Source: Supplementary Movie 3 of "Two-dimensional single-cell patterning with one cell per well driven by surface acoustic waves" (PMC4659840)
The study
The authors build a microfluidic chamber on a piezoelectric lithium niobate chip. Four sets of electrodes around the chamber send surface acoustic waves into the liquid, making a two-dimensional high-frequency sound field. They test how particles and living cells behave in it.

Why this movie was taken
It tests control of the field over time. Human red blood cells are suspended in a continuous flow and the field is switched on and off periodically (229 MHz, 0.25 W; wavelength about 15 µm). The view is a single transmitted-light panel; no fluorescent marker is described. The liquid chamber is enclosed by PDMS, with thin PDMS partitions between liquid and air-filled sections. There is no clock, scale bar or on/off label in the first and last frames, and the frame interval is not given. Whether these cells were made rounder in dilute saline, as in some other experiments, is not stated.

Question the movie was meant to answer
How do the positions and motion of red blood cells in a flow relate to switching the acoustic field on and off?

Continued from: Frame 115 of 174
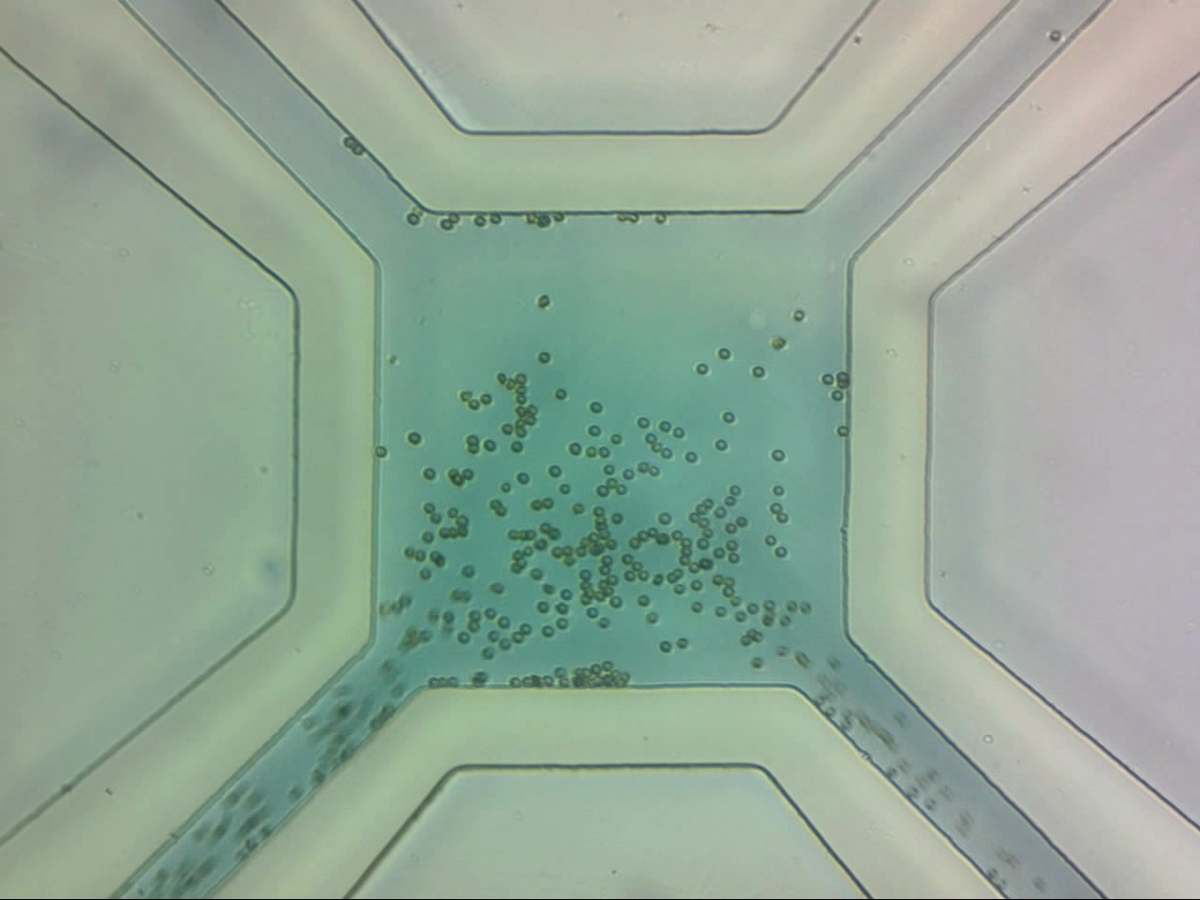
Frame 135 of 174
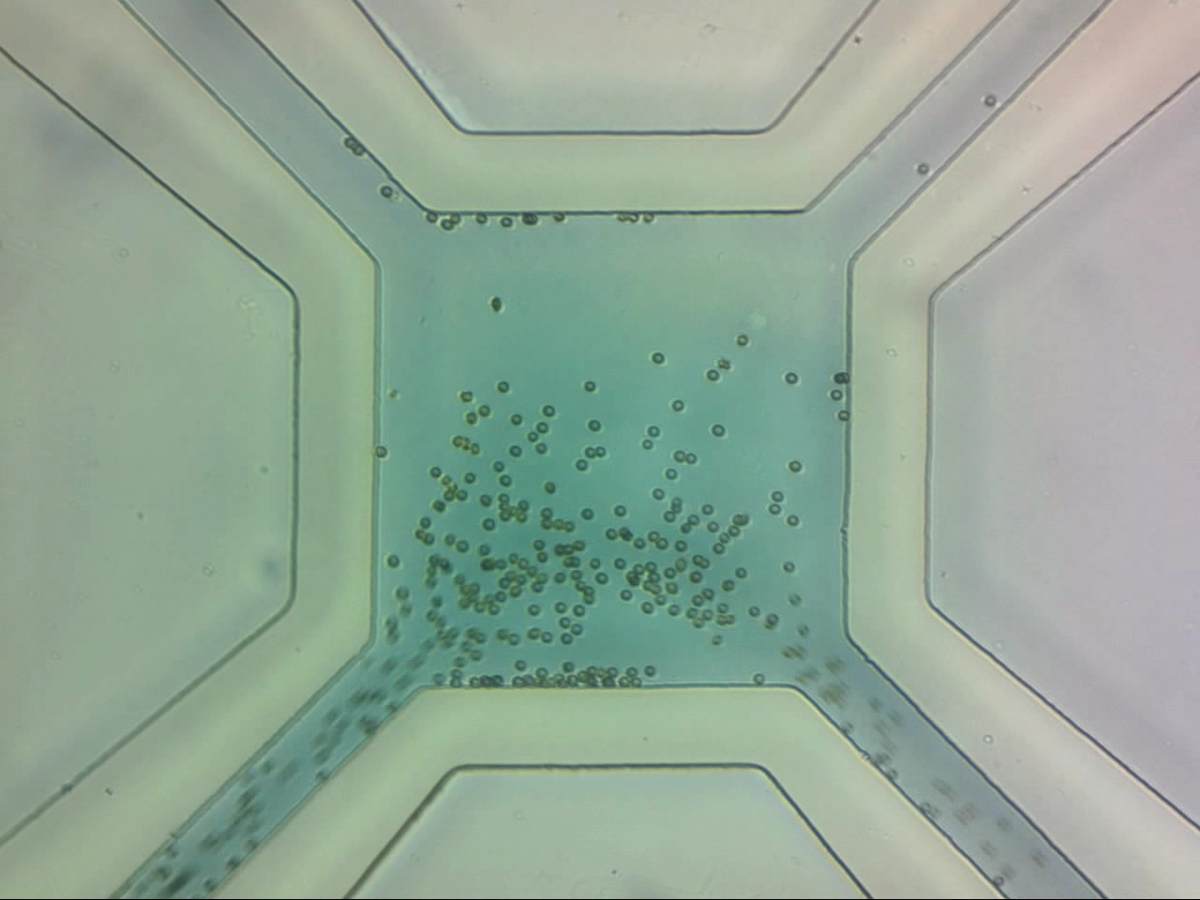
The red cells pass through another capture and release and are drifting again at frame 135. They snap into the diagonal grid at frame 116, hold through 124 while the outlet channel drains and a queue builds at the lower right entrance, then are loose at 125 and refill the outlet. That release comes 21 frames after the last, so the cycle is steady. Trapping still shows no obvious fatigue or lysis.

Release lets the central band and queue spread left toward the outlet. Held cells in the upper left are again dark, tilted ovals that turn rounder, as expected of tilting discs. The lone upper cell shows a narrow profile at 135 while others drift, so shear probably tumbles it without sound. It barely moved during the hold, yet about three in ten cells in the centre and right slid up and left along the rows, so the slip depends on where a cell sits.

The lower-wall heap spreads into a row by about 124, then cells sliding in from the right stack up again by 132–135. A cell beside the upper left corner creeps into the upper left channel. Both fit weak wall contact in slow fluid rather than firm adhesion.

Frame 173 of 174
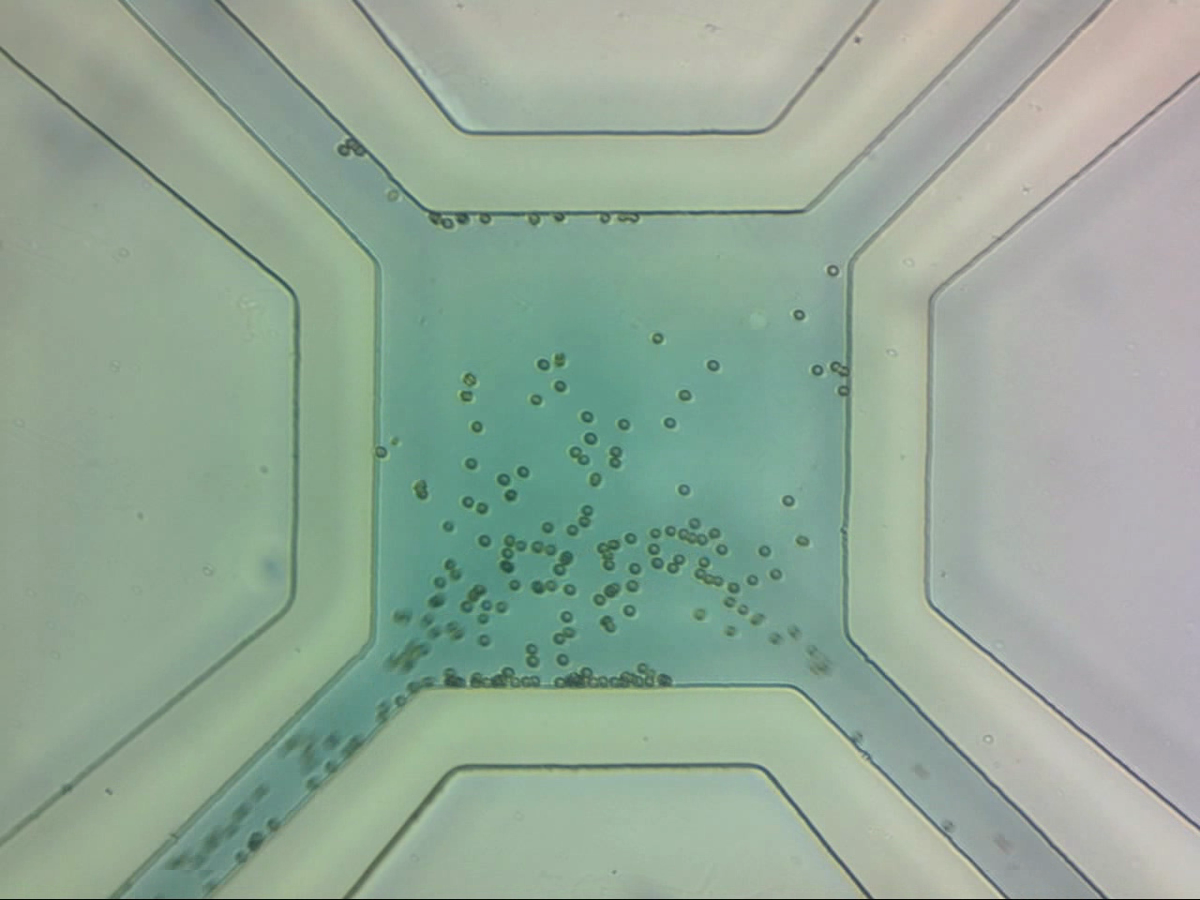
The red cells complete two more captures and releases and end the interval draining toward the lower left outlet. They are caught at frame 137, held to about 146 and free at 147; they snap back into the same diagonal sites at 157, hold through 166 and are loose at 167. Releases from 17 to 167 average about 21 frames per cycle and vary by only a frame or so, so the switching stays regular and trapping does not visibly weaken.

A square of four cells near the left wall keeps its sites throughout the last hold, then breaks up. Several centre and right cells instead slide up and left along the rows while held, in both holds. After release, upper cells move left and slightly down. The upward part therefore comes and goes with the sound: probably guidance by the rows, with streaming or a travelling-wave push possible too.

The queue at the lower right entrance swells to a clump by 165, then spreads left as an arch. Fewer cells now occupy the chamber, roughly 30% less cell area than at 135, and the inlet looks sparser, probably because release exports cells faster than they arrive. A few tilted ovals near the top turn rounder after release, but most cells looked nearly round throughout. No lysis is evident.

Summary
The red cells move under two competing influences: drag from the flow, and a force that appears and disappears cyclically, most likely acoustic radiation force. When it appears, disordered cells shift about a cell width or less into a diagonal grid, mostly one cell per site, while flow continues. Nearest sites are about 1.4 cell diameters apart, close to 10.6 µm if the grid repeat is the 15 µm wavelength. The outlet channel then drains, and arriving cells queue near the lower right entrance. When it disappears, drag breaks the rows and carries cells toward the lower left outlet, fastest near its mouth.

There are eight holds, at about frames 4–16, 24–37, 48–59, 72–81, 93–103, 116–124, 137–146 and 157–166. Releases come every 20–22 frames, but the first three holds last 12–14 frames and the later ones 9–11. Different cells fill the grid each time, yet its sites stay in the same places, so the sound field, not the cells, sets them. Cell area in the chamber falls by about half by frame 173; it stays nearly level during holds and drops mainly between them, probably because release exports cells faster than they arrive. Trapping shows no obvious fatigue, and no lysis is evident; neither tests cell health.

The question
The movie answers this largely for position and partly for cause. Cells alternate between grid positions and drifting with the flow. The first capture (frames 3–4) and release (16–17) show it, and it repeats eight times, with no trace of the grid left while cells drift. Capture and release each take about one or two frames.

Control differs by place. In the left half almost no cell changes site during a hold. In the centre and right, roughly one cell in eight to one in three slips up and left along the diagonal rows, some by four or five sites. Several cells on the right and upper walls also park during holds and creep along the wall between them. Lower-wall cells only slow down.

The link to the field is inferred, because no on/off label appears. Periodic flow stoppage is unlikely, since cells keep entering and the outlet drains during holds. Without a time scale, response time and force cannot be calculated.

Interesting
Held cells in the upper left, most clearly in frames 24–37, look oval with a shared tilt along the rows and turn rounder and randomly oriented after release; most cells elsewhere stay nearly round. Acoustic torque probably tilts the discs, though stretching or two cells in one site is possible. I am fairly sure of the shared tilt and unsure of the cause. Side-view or holographic imaging, with rigid (fixed) discs and sphered cells as controls, would separate them.

Slipping cells go up and left in every hold, although the same region drifts left with no rise when the field is off. The rows seem to confine cells better across than along, so leftward drag may simply be steered. At least one lone cell ran nearly twice as fast as it drifted, so streaming or a travelling-wave push, or lifting into faster flow, probably adds to drag. I am sure of the direction and unsure of the force. Tracer beads, runs without flow and swapping the relative power of the electrode pairs would test this.

Right-wall cells advance about one grid repeat per release, so the sound field reaches at least that wall and most of those cells are not firmly stuck. Lower-wall cells slide and heap up repeatedly, and drifting cells form short chains, from weak adhesion, slow near-wall flow or collisions between cells at different heights. I am unsure which. Coating the PDMS with albumin, varying plasma protein or dextran, and tracking wall cells at several flow rates would help.

